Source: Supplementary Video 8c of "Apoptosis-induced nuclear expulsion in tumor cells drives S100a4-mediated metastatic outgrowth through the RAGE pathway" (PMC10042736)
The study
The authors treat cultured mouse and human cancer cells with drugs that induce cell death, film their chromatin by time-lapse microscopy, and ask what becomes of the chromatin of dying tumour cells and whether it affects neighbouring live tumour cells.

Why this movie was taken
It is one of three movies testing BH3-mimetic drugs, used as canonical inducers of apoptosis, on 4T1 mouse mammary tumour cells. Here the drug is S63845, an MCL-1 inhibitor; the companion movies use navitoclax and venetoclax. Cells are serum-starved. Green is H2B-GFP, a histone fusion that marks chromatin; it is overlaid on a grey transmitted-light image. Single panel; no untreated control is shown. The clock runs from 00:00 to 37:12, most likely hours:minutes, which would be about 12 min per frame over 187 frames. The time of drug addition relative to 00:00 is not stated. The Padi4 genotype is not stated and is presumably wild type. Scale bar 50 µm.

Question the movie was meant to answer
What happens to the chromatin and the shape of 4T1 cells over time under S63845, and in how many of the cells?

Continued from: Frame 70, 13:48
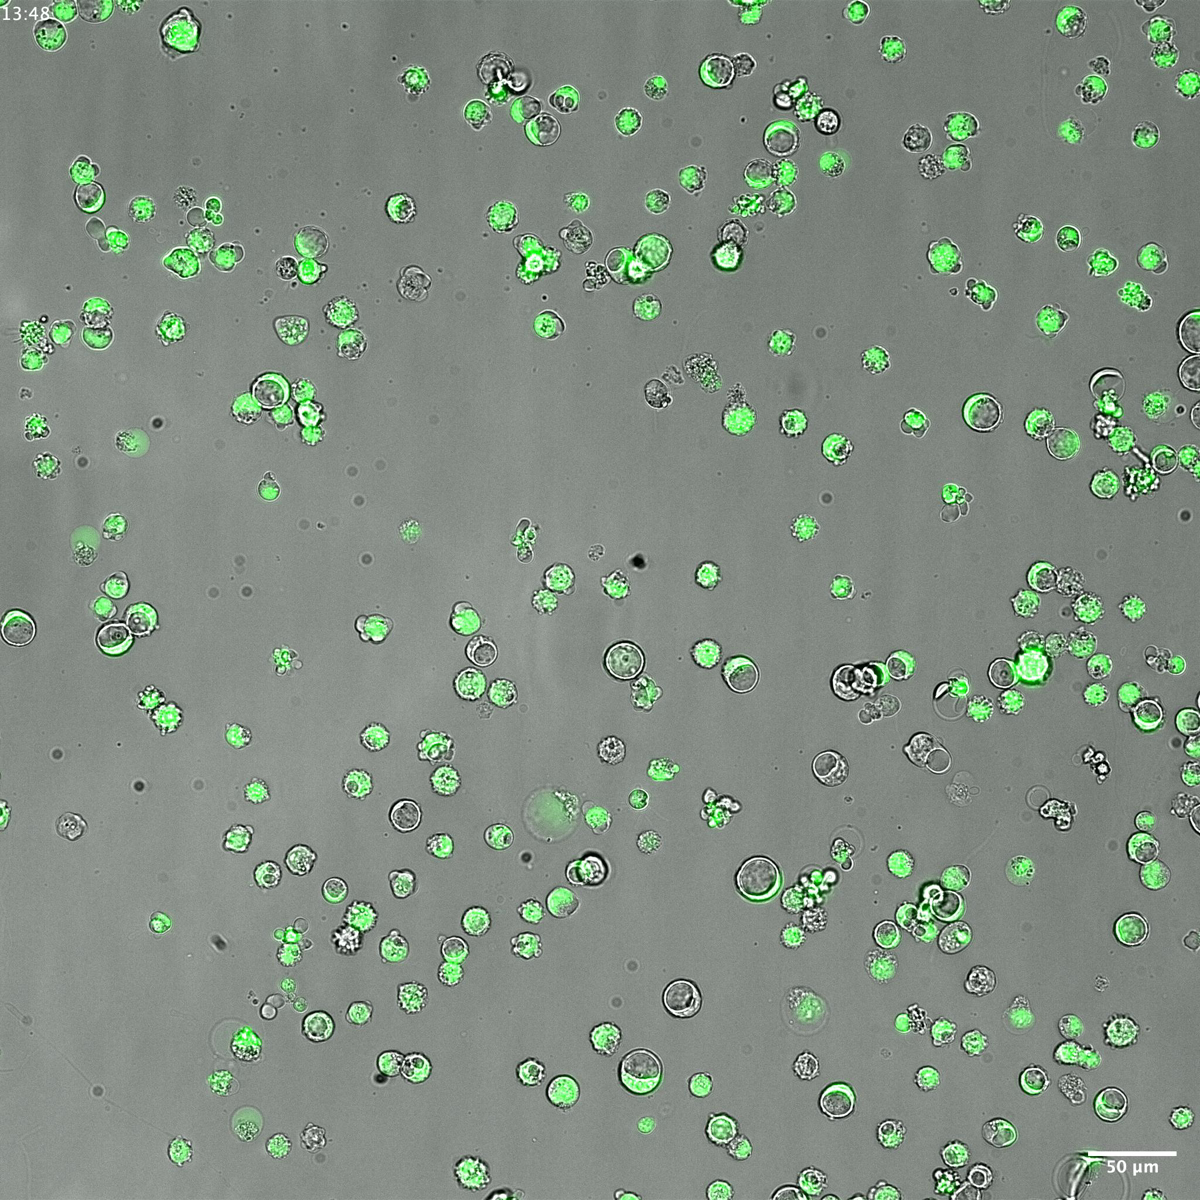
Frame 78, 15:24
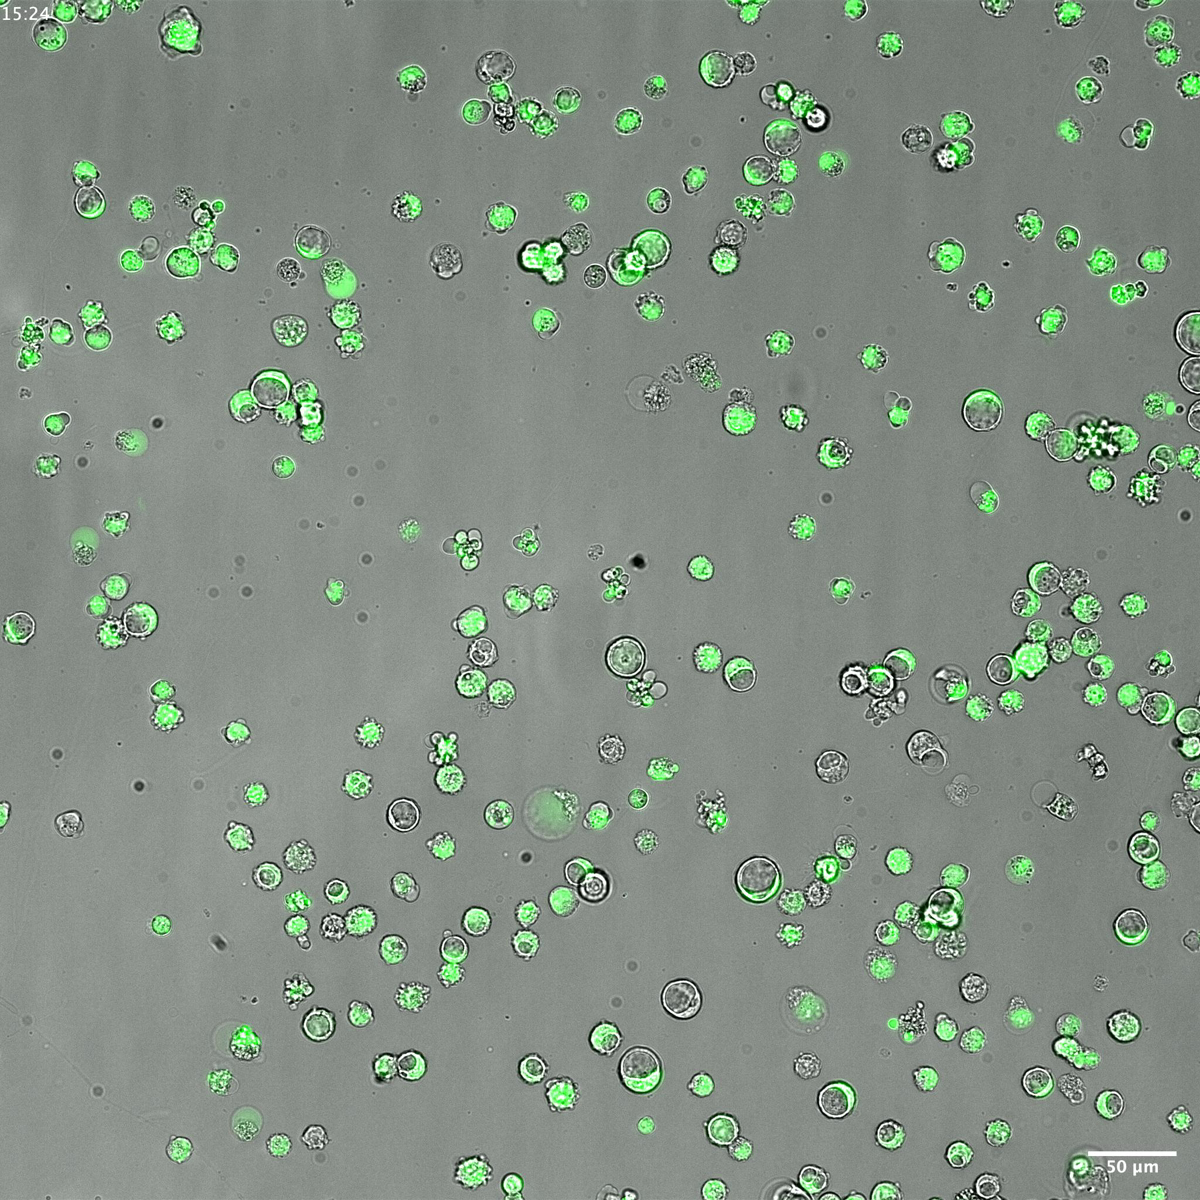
The clearest new chromatin event is an abrupt release from one cell, while vacuolation elsewhere stays reversible. In the upper left, the cell that shed small bodies around 10:00 had drawn its chromatin back into a compact, bright mass; it keeps that form to about 14:00, begins to swell at 14:12, and by 14:24 is a grainy remnant capped by a smooth, evenly fluorescent lobe that then persists for an hour. Sudden nuclear and cortical rupture, with chromatin decondensing into the new space, fits best, and it comes hours after apoptotic breakup began. Free histone filling a bleb could look similar. Older hazes beside remnants at the left have the same arrangement, so this is a repeated route; this cell showed no large vacuole beforehand.

A vacuolated cell in the left-hand cluster loses its clear space over the same 24 minutes and turns knobbly, again probably by expelling fluid. Nearby, a ragged bright group tightens into dense, refractile lobes, while a grainy, H2B-GFP-negative cell nearer the middle gains a pale balloon. Contraction and lysis therefore coexist, but most chromatin remains contained, and S63845's share is unproven.

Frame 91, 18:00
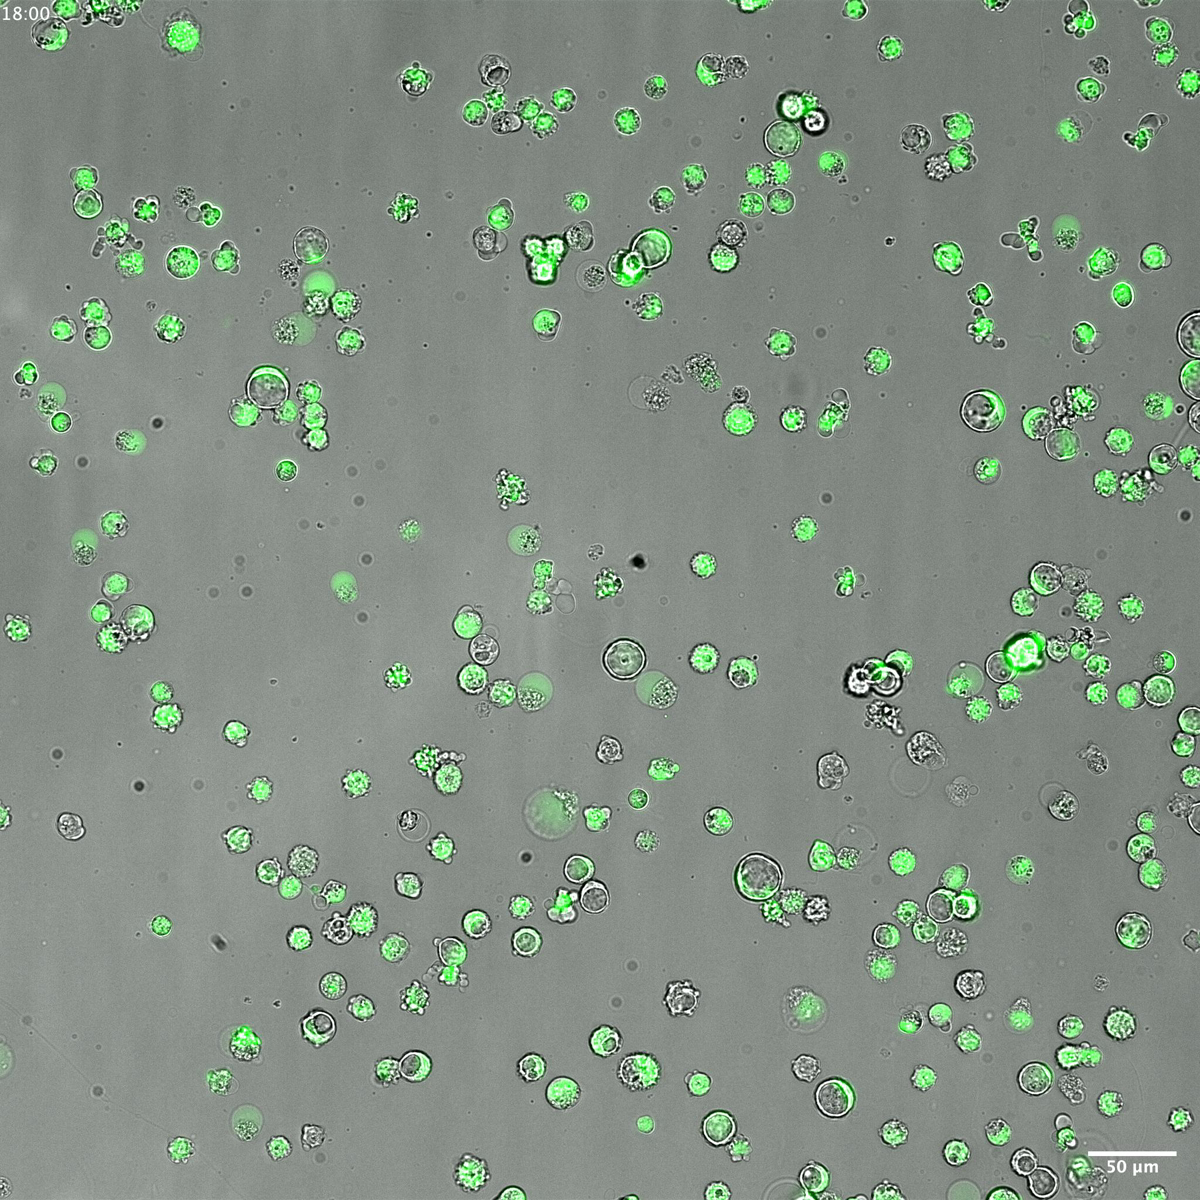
Chromatin release into a single smooth lobe is becoming a common way for these cells to die, and the order of failure is now clearer. Several more cells, notably around the centre, form a grainy remnant capped by dim, even H2B-GFP. One at the upper right is compact with a dark rim at 15:48; at 16:00 it has lost that rim and raised a thin, pale blister while H2B-GFP is still inside, and over the next hour the signal passes into the blister and leaves the remnant depleted. The plasma membrane therefore seems to fail first, and the chromatin, or its histone, follows.

Beside the large vacuolated cell at the centre, a multi-lobed cell carries H2B-GFP in separate lobes to 16:12, pulls together into a small sphere by 16:24 and releases an even lobe at 17:48. Apoptosis-like blebbing, even with chromatin split between lobes, can thus end in rupture and release.

A ballooned cell in the right half holds compact chromatin to 16:48, then fills with haze by 17:12. Swelling therefore preceded dispersal there, although freed histone could also give an even haze.

Vacuolated cells diverge again: two near the bottom have lost large clear spaces and turned knobbly, while another at the lower left has become a pale ghost. Most chromatin remains contained, and S63845's contribution is still unproven.

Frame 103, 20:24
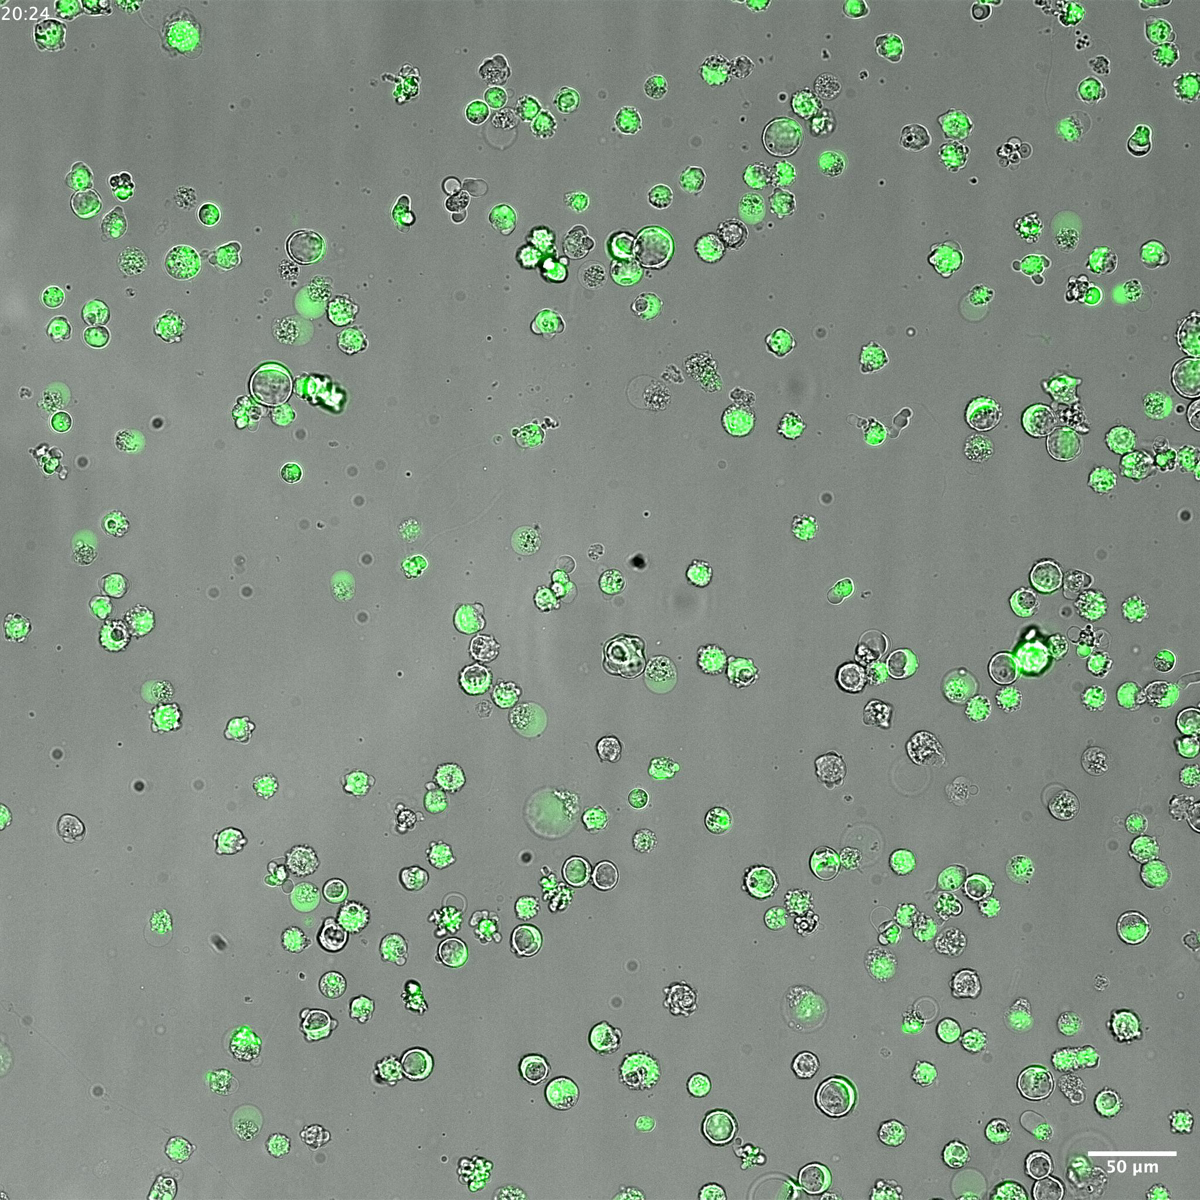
Blebbing and chromatin release now look like stages of one death route. In the right half, a multi-lobed cell draws in its lobes over these two hours and ends as a small, smooth oval with compact H2B-GFP; one at the upper left also rounds into a tight, bright sphere. In the upper-right group, two small rounded cells hold compact chromatin until 19:12, then by 19:36 each is a grainy remnant with an even H2B-GFP lobe, bright in one and faint in the other. Probably caspase-driven blebbing ends in a quiet, shrunken stage, and the membrane and nucleus later rupture. The single cells followed earlier at the left, lower left and centre passed through these stages in the same order, so such rounding is better read as a shrunken corpse than as recovery.

A nearby cell turns grainy and dim in the same 24 minutes without a lasting lobe, perhaps leaking its histone. A large vacuolated cell at the lower centre shrinks and turns knobbly, whereas the one at the centre is lumpy at 20:24 but no smaller. Most chromatin is still contained.

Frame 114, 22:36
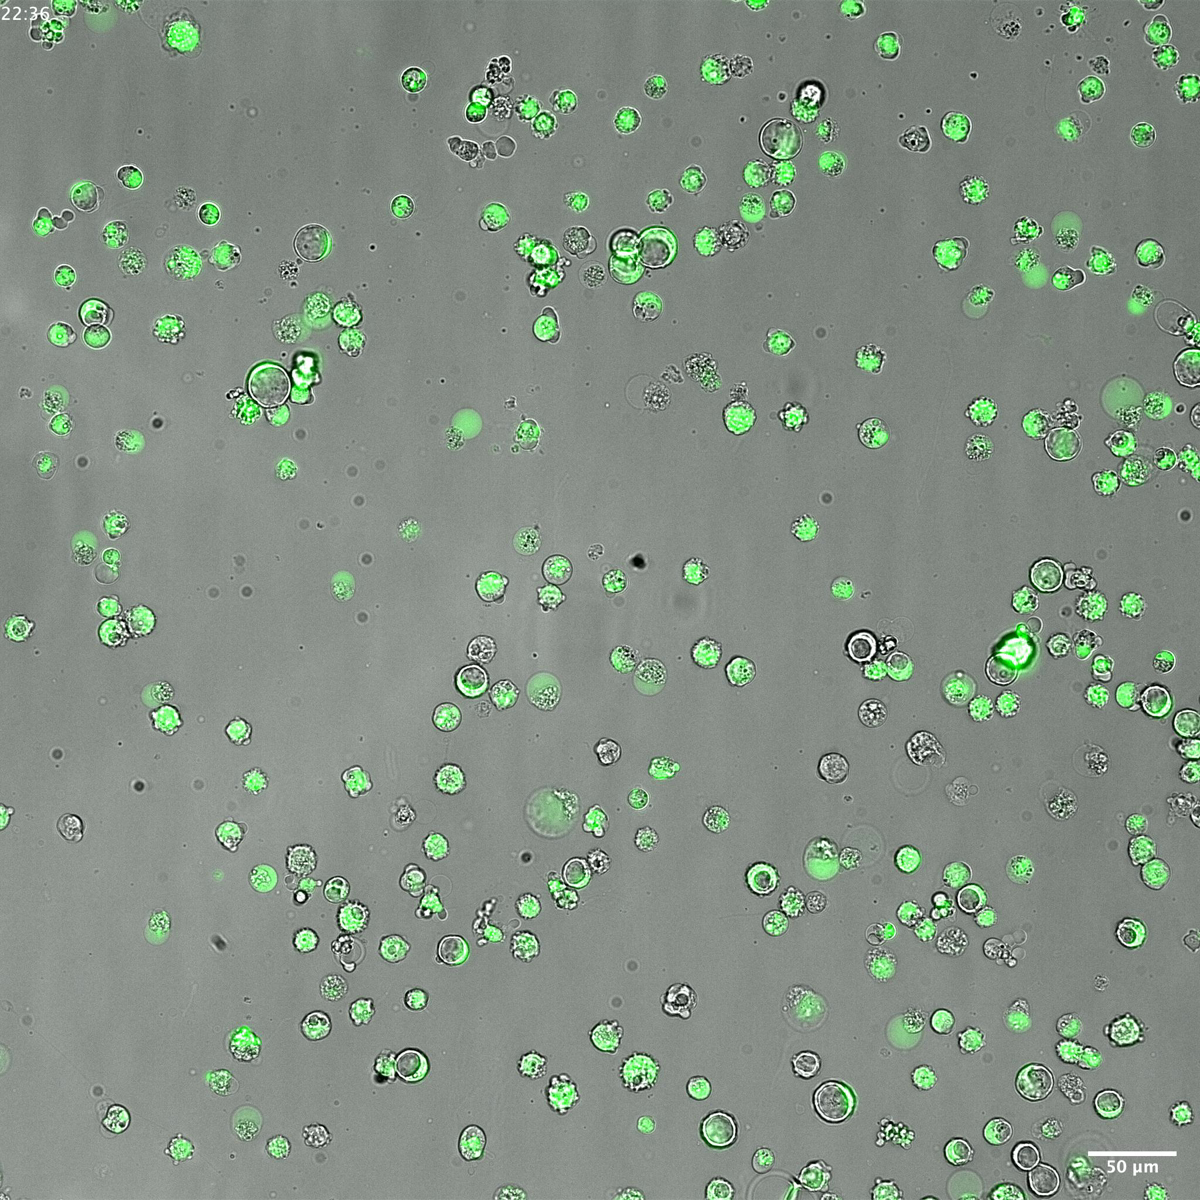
Chromatin release and loss of vacuoles are both abrupt, and both continue side by side. Left of centre, a small lobed cell keeps compact H2B-GFP to 20:48, but by 21:12 it is a grainy remnant beside an even lobe. Remnant and lobe drift, then settle together, so some membrane or gel still tethers them. In the upper right, an unusually large even lobe appears by 20:48 beside a ragged, contracted cell and persists. In the lower right, a vacuolated cell with a chromatin crescent now holds a broad haze around a brighter patch, suggesting that swelling can also end in dispersal.

By contrast, the large vacuolated cell at the centre stays round to 21:12, then shrinks within 24 to 36 minutes, its contained H2B-GFP brightening as it is concentrated. That speed suggests expelled fluid rather than slow pumping.

The ragged bright group at the left softens into rounded lobes, then turns dense and refractile again. Its intensity therefore partly reflects contraction or orientation, and I leaned too heavily on it as condensation. A nearby shrunken sphere loses its refractile rim in a single step at 22:36 and turns grainy while its H2B-GFP stays in place. Its membrane has probably become permeable, which need not free the chromatin.

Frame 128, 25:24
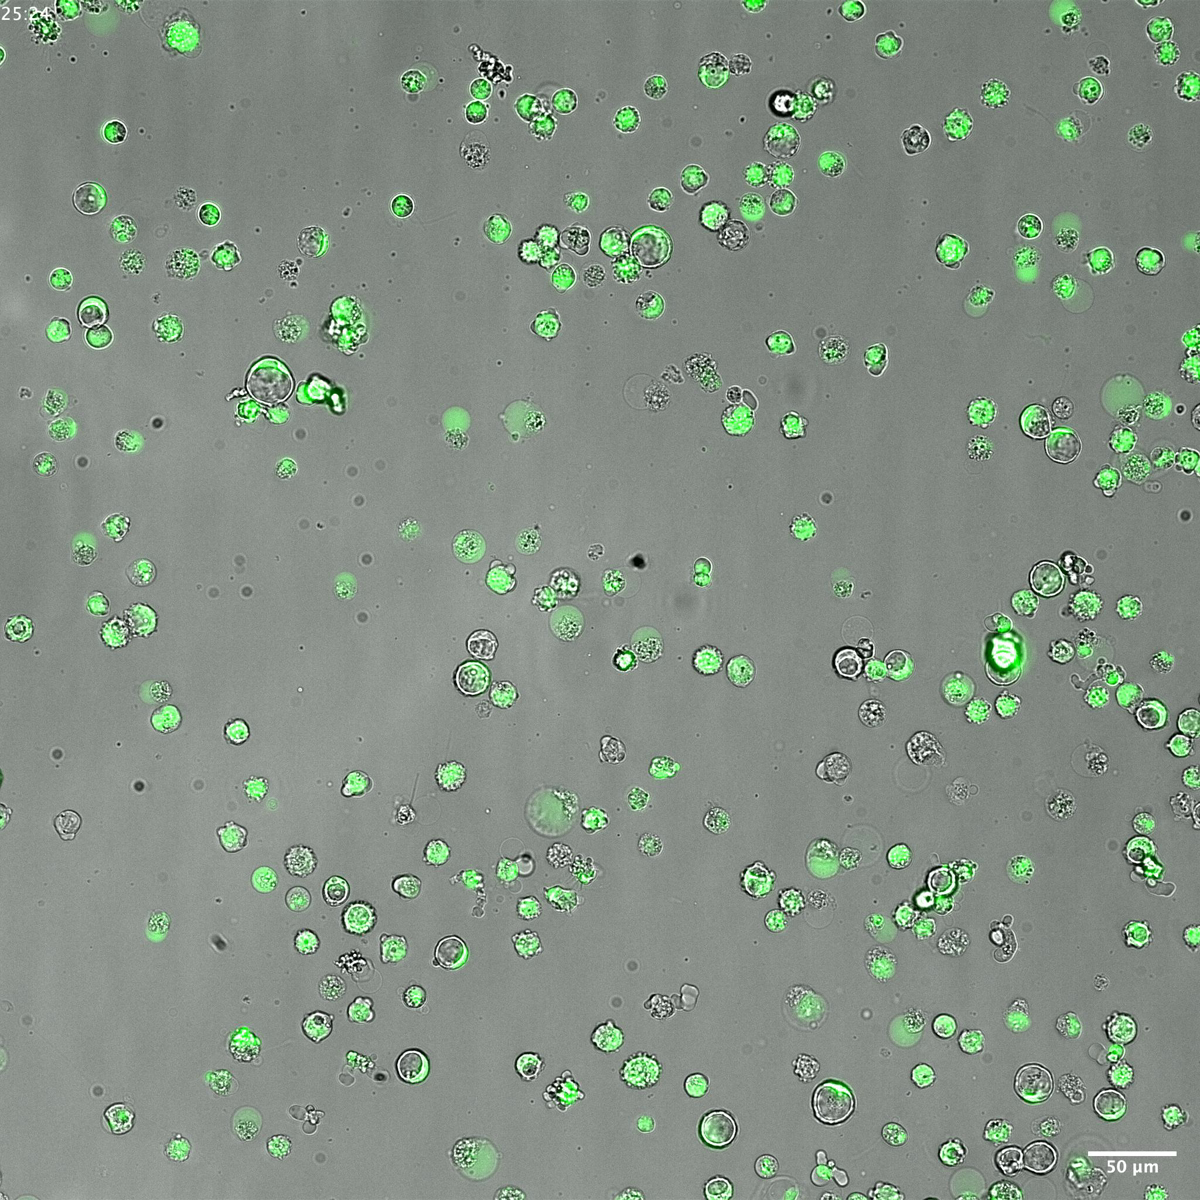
The cells continue to release chromatin one at a time, usually as an abrupt step after a long quiet period. Left of centre, a ragged cell with attached fragments keeps compact H2B-GFP to 24:24, but by 25:00 it is a grainy remnant beside a faint, even lobe. A knobbly oval cell near the bottom has done the same by about 23:36. Older lobes stay round and their signal persists, so a stretched membrane or chromatin gel probably still holds the histone.

Contraction is a separate abrupt step: the central cell that lost its vacuole after 21:12 shrinks between 23:00 and 23:24 into a dark-rimmed body with intense, compact H2B-GFP, fitting caspase-driven collapse, and has not ruptured. In this cell losing the vacuole was probably a step toward death, not recovery. Two tight spheres in the upper left stay unchanged, so the shrunken stage can last hours, whereas another at the far left has lost its refractile rim by 23:00 and keeps its chromatin in place.

Vacuolation still runs both ways: a cell at the lower centre right turns knobbly while one in the right half gains a clear space and chromatin crescent. Most chromatin remains contained.

